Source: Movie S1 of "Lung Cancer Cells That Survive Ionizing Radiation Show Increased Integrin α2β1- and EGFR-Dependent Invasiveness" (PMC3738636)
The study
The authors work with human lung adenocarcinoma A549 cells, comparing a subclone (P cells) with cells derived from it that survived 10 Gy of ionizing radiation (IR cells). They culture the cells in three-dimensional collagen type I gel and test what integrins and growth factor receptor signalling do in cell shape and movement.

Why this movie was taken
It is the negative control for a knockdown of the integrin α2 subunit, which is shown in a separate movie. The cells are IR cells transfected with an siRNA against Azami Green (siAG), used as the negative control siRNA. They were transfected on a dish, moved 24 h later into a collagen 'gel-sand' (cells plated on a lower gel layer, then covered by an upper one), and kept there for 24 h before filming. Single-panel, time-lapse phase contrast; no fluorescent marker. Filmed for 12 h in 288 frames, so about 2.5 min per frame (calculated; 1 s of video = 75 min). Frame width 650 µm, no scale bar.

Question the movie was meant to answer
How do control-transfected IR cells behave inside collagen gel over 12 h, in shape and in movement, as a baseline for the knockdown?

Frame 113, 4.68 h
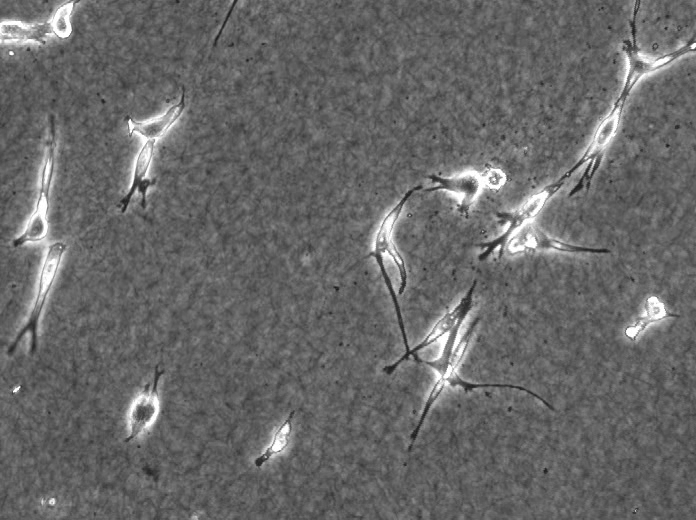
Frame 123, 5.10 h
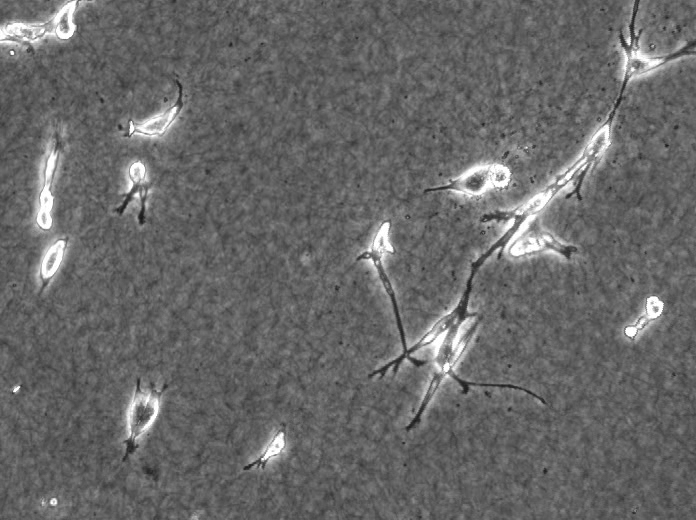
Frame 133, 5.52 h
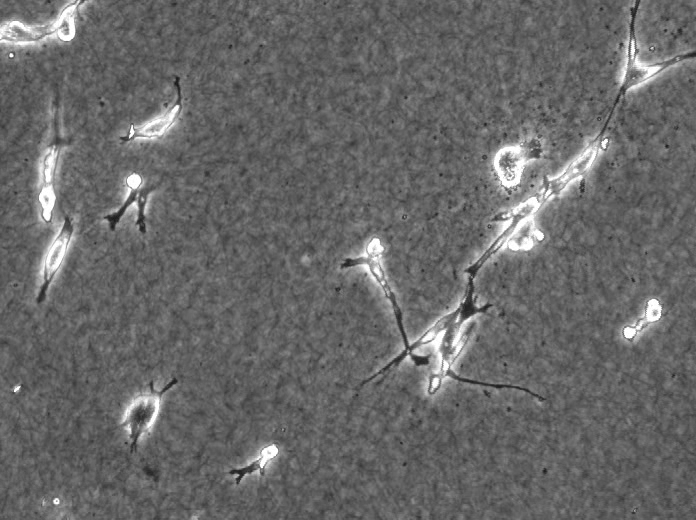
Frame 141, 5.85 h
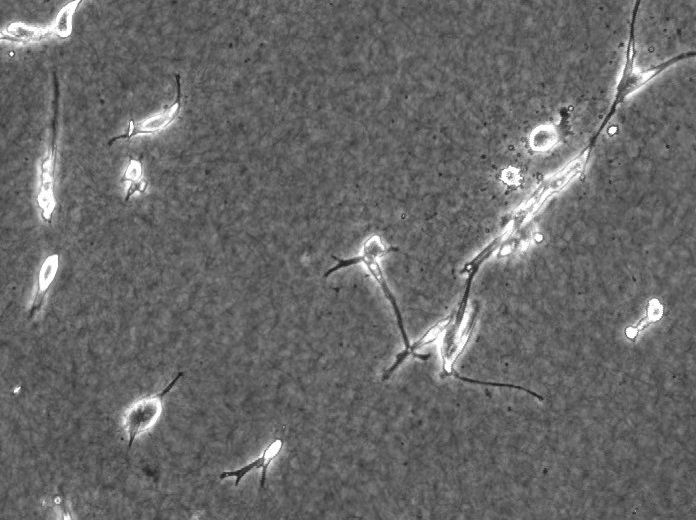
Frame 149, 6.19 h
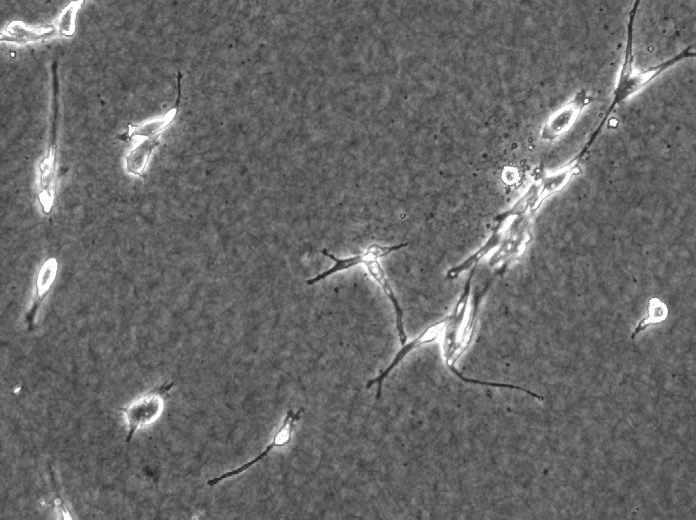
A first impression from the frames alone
A compact, mostly rounded cell makes one of the fastest body moves in the film, passing its partner on the way. Seen: between 5.10 and 6.19 h this cell withdraws its sideways process, rounds up, forms a granular extension on the opposite side and moves its body roughly 80-100 µm. About 40 µm of that falls between 5.48 and 5.81 h. Its ragged partner stays almost in place, so the pair as a whole is not drifting. My notes gave only the separate steps and missed the total. Most long, spindle-shaped neighbours move their bodies by 15-25 µm at a time. Established: tumour cells can migrate in rounded, contractile modes that depend less on integrins. Inference: in these IR cells, long processes may reflect grip more than speed, and the same cell may switch between a slow gripping mode and a fast rounded mode. This bears on the knockdown, because a rounder shape need not mean immobility.

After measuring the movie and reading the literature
Rounded lung cancer cell sprints behind leading protrusion
One compact lung cancer cell pulls in its old arm, grows a new front on the other side and moves about 95 micrometres in just over an hour, but it is a single event and compact cells were not faster than elongated ones in these films, so it looks like one cell changing direction rather than a separate fast, round way of moving.

What cannot be tested comes first. This is one event in one cell; the files allow no z-stack, nuclear label or myosin inhibition, so cause and mechanism are open.

The observation is right. In the control film a smooth, compact cell sits beside a smaller ragged cell above a strand of elongated cells. For five hours it sends out short processes but stays within about 20 µm. Then its left process shrinks and a granular front appears on the opposite side at frame 127. The body moves 97.5 µm in 1.17 h, with 5-min steps to about 150 µm/h, past a partner displaced by about 12 µm during the passing. Drift is small, and true sampling is 5 min. Of 54 automated tracks this is the fastest, but strand cells could not be followed.

The inference that rounding is a fast mode, and that long processes mean grip, is not supported. The fast cell has a leading process, and its body goes from aspect ratio 1.03 to 1.90 while still moving. By eye the front precedes the fast phase by only one or two samples; two automatic measures of the front failed, so this order is weakly established. Round-bodied tracks did not stand out: 0 of 7 reached 30 µm/h, against 13 of 40 others, some of them segmentation faults. The relation of shape to speed is not significant (rho 0.12-0.19), so elongated cells are not shown to be faster either. One other track did reach 54 µm/h with a round body, but it had long processes: body shape is not cell shape. Of ten usable fast tracks, eight had a process on the side of travel, judged by eye.

In the α2-knockdown film 0 of 27 tracks reached 30 µm/h. Under α2β1 blockade round windows reached at most 20.4 µm/h, although one less round window reached 32.6. In these films, then, round cells lacking α2β1 function mostly stay put; the point that a rounder shape need not mean immobility holds for this one control cell only.

The simplest account is re-polarisation in stop-and-go, protrusion-led migration (about 70%). Sliding along the gel interface, where the assay places cells, remains possible.

The paper plots 6-h speeds and turning tracks, and shows that α2β1 blockade rounds and slows cells, but not this move. The nearest opened work describes fast rounded rears in A2780 cells. What is left is a single A549 example of a known kind of movement.

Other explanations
1. A distinct fast rounded mode with little integrin use, about 12%. For: AR 1.03 while fast; one more track (T40) reached 54 µm/h with body AR 1.30, a case I had not weighed. Against: T40 has a long trailing process and then a front, and this cell has a leading process, so a round BODY is not a round CELL; among tracks with median AR<1.4, 0 of 7 reach 30 µm/h, against 3 of 13 (AR 1.4-1.8) and 10 of 27 (longer). These counts include some of the faulty tracks, and the trend is not significant: AR against median speed rho 0.12 (p 0.42), against maximum rho 0.19 (p 0.20). In S2, rho 0.05 (p 0.80).
2. Sliding along the gel interface or an old track, about 15%. The assay puts cells on that interface. The nearly still partner argues against bulk flow only. Speck counts along the path were inconclusive (44 against median 52; 70 against 95th percentile 71).
3. Identity swap, under 3%: the large smooth and small ragged rings differ through the overlap, though they blur together at f129-133.
4. Drift or repeated frames, under 1%.

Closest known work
Nearest opened: PMC6863396 (passages): A2780 cells in 3D matrix with a rounded, fast-retracting rear driven by RhoA. Same: a compact body following a front. Differs: cell type, matrix, molecular readouts. Left as new: only one radiation-survivor A549 example, without mechanism.
PMC3738636 (source, opened): same cells, turning tracks, round and slow after α2β1 block; no single burst.
PMC10881163 (opened, passages): fibroblasts migrate discontinuously with abrupt tail retraction; its subject is keratinocytes.
PMC8253101 (opened, passages): rounded amoeboid melanoma cells in collagen are less invasive than an elongated line; compares populations.
PMC7253430, PMC4651903, PMC8423822: search openings only. No fast rounded mode in radiation-survivor A549 turned up in my searches, which are limited.

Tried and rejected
Automatic front timing failed: the first box counted almost no dark pixels even when the front was visible, although the same threshold saw the rear process; a fixed sector ahead gave 16-36 dark pixels before and during with no rise, though its rear-process control worked. Its texture rose (21 at f123, 28 at f127, 46 at f131) but the arriving halo contributes. Front timing is therefore by eye.
Correction: pooled windows had shown round ones slowest (median 5.7 against 8.6-11.3 µm/h). Windows overlap; per-track tests show no significant relation, so I withdraw any statistical claim. My check leaving out the lower-left round cell removed no windows.
Segmentation lost this cell at f137, and the a check partner figures are of the merged strand; replaced by a check. The upper-left spindle: 38 µm in 0.84 h by a lagging template, peak step 110 µm/h. S3 untreated: no shape-speed relation. Speck test inconclusive.

